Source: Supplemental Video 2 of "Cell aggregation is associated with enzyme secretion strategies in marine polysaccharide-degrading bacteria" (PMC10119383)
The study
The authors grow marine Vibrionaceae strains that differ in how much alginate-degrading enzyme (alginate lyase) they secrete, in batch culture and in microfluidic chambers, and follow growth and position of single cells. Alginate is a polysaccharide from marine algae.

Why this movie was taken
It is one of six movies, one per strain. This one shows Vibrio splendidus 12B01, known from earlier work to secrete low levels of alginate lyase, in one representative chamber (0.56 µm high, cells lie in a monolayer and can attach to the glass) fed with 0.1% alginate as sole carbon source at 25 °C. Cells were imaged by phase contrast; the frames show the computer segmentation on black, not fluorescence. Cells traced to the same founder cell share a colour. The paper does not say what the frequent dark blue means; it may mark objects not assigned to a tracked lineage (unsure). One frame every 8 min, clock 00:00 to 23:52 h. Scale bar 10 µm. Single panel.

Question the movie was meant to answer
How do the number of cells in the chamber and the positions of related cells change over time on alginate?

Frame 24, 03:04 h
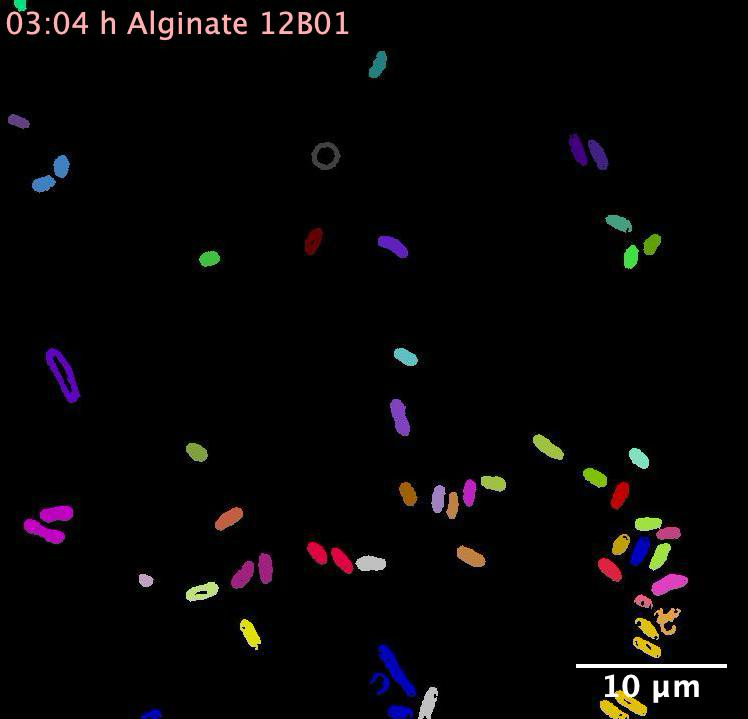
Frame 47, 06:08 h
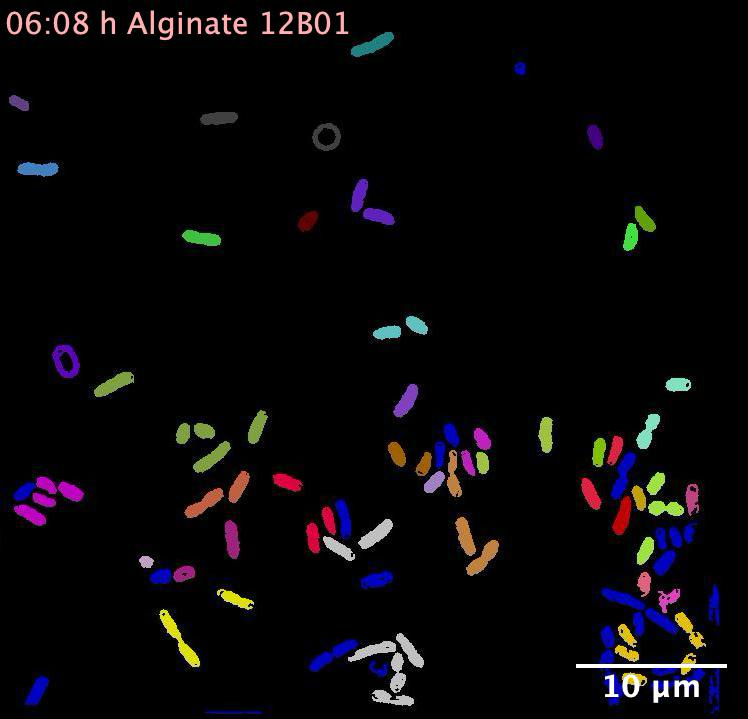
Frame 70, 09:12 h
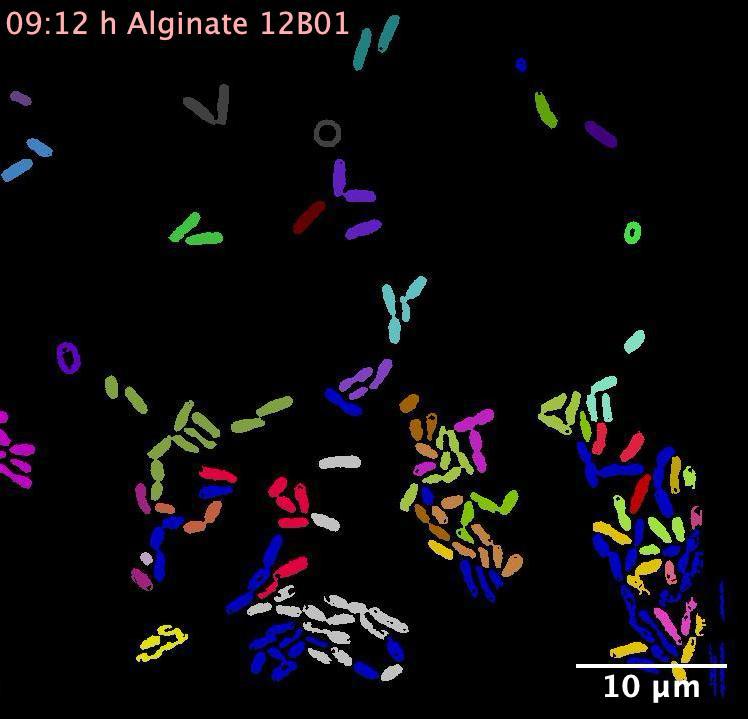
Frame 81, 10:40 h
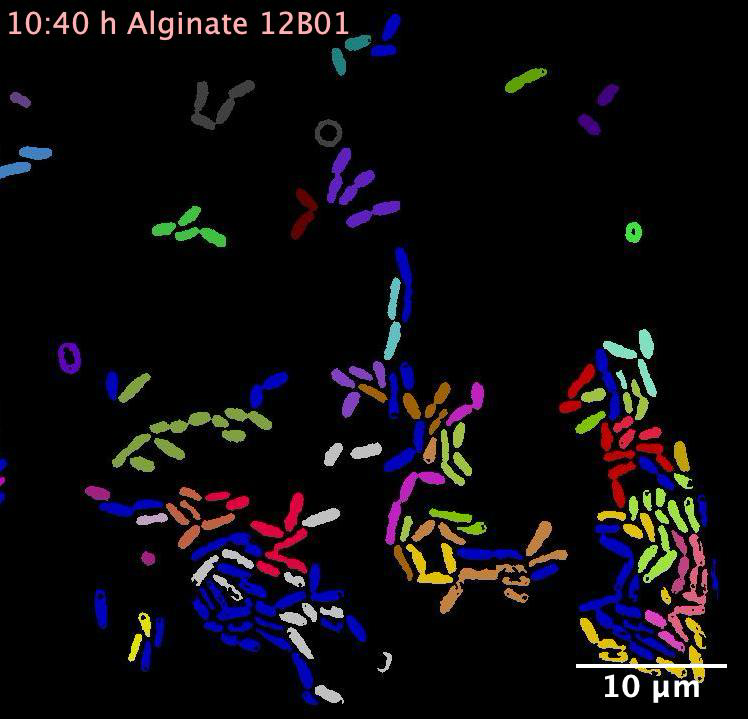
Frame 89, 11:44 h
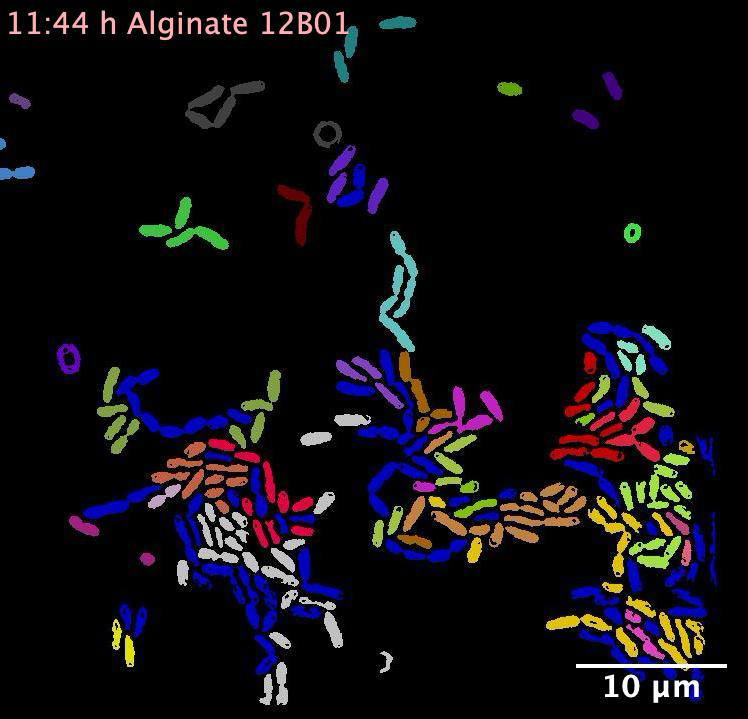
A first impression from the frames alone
The same lineages lose a daughter at an early division, then keep both at a later one. Several isolated lineages are seen as a pinched cell or a pair around 02:00-03:20 and as one cell by about 04:00. After the next divisions, near 06:08-07:28, they keep both daughters, and some become quartets by about 10:40. One upper-right lineage drops back to one cell twice (by 03:20 and by 06:08) before keeping a pair at 10:40. Because the change occurs within lineages, washout of the loosest founders alone does not explain it well. Cells may be acquiring surface adhesion with time on alginate, or the attached sister may keep the adhesive pole while the other leaves. This sharpens the population-level dip in the summary; the cause is a guess.

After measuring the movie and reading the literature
Early daughters leave, later daughters stay put
In one chamber of alginate-fed Vibrio, 14 of 20 scored divisions in the first four hours lost one daughter within about an hour, against 2 of 18 between six and ten and a half hours, and 11 colour-coded families changed from losing to keeping.

The cause is untested: no adhesion or motility marker, flow record or replicate 12B01 chamber was available. What follows is a count from one chamber by one unblinded scorer.

When a bacterium on glass divides, both daughters can stay or one can leave. The first reader proposed that the same families of V. splendidus 12B01 do the second early and the first later. The pixels support that, with corrections. Frame-by-frame crops show cells pinching, separating, and one half-sized cell remaining. Using detector candidates and serial sheets, I scored 14 of 20 divisions before 4 h as losing one daughter within about an hour, 4 of 13 between 4 and 6 h, and 2 of 18 between 6 and 10.5 h. Counting the excluded cases against the claim leaves 14/24 against 4/20. Of 13 families with a loss and a later scored division, 11 kept both at the next one. Middle and right clusters behave like the open upper field.

Some of the reader's examples fail. The upper-right pair at the start is two founders, so that lineage loses one daughter, not two. The late grey pair is a new arrival under an old label. The light-blue sister left over the image edge.

Counter-examples are real. Six early divisions kept both daughters; second olive and yellow families lost twice; a purple cell lost a daughter at about 7:20 h and an olive cell at 11 h. A bulk growth balance rose again at 6-8 h, against the reading, but was too noisy to use.

Dropout does not explain the scored losses, since the sister does not return, and drift is smooth. Cell size was nearly equal at losing and keeping divisions in five families but rose by 20-25% in teal and salmon. A fading loading disturbance remains open: founders also vanish fastest in the first two hours. Falling motility would look the same at 8 minutes per frame. Strengthening attachment or cohesion is my best guess, about even odds.

The other five movies, each another strain, do not show it clearly by eye but were not scored. The source paper says cells may disperse after division and plots resident cells; I read only legends of its supplementary figures. The nearest paper opened, PMC11493405, reports non-dispersal on alginate in ZF270; the time-dependent change of daughter fate in 12B01 is what remains. PMC7042694, seen only as an abstract, may cover the general idea. Scoring replicate 12B01 chambers from the authors' tracking data would be the next test.

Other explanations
1. Flow or loading disturbance fading by about 5-6 h. For: founders also leave fastest at first (upper-field objects 32 to 17 in 2 h). Against: isolated cells lose one sister and keep the other for hours; no drift jump. Not excluded, about 0.25.
2. Motility falling after inoculation: arrivals and moves are seen (olive f28-30, grey f35, light-blue exit); inseparable at 8 min per frame, about 0.15 as sole cause.
3. One sister permanently keeps the adhesive pole: predicts continued shedding, so it fits the early phase only.
4. Larger cells wedged in the 0.56 µm chamber. Pre-division areas at losing and keeping division: green 379/399, light blue 452/424, cyan 404/436, indigo 526/530, orange 460/462 px, nearly equal; but teal 368/462 and salmon 379/457 grew by 20-25%. Weak, not excluded for those two.
5. Crowding or public goods: middle-cluster cells lost sisters early and isolated upper cells kept them later, so local density is not sufficient; chamber-wide products could still act.
6. Dropout or mistracking explains grey and the first upper-right 'drop', not the scored losses.

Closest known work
Nearest opened: PMC11493405 (passages), same group, V. cyclitrophicus ZF270: on alginate cells often do not disperse after division, and breakdown products make them leave. Same kind of device and substrate. Left as new: daughter fate scored per division and changing from loss to retention within families, in 12B01.
PMC6792450 (passages opened): 12B01 forms denser aggregates than 13B01; flask cultures, no daughter fates.
PMC11263347 (passages opened): attached E. coli under flow, division, detachment and attachment counted; no within-family switch in the passages read.
PMC7042694 (search abstract only): P. aeruginosa PAO1 and PA14 during reversible attachment, asks whether cells help their progeny attach. Closest in concept, not opened, so it may already contain the general result.
PMC6855561 (search abstract only): polar flagellar attachment, many cells detach, some become irreversibly attached.

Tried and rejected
1. Automatic loss/gain list: false events from cells moving over 22 px, a blinking dot and ring fragments; used only to locate events.
2. Bulk balance of elongation against net area growth: loss 0.211/h at 0-2 h, 0.080 at 2-4, 0.046 at 4-6, but 0.090 at 6-8, which goes against the reading. It also shows dips at 2-4 h in 9ZC13 (net/elongation 0.44) and 9ZC77 (0.66). The method gives impossible values elsewhere (2.0 at 12-14 h here, over 4 in 13B01), so I give it no weight either way.
3. A strict 'first division loses, later ones keep' rule: broken by purple, second olive, yellow and several early retained pairs.
4. Not scored, crowded or mislabelled: red f2, khaki and lavender f15, right yellow f24, upper plum f33, lower plum f46 and upper plum f56.

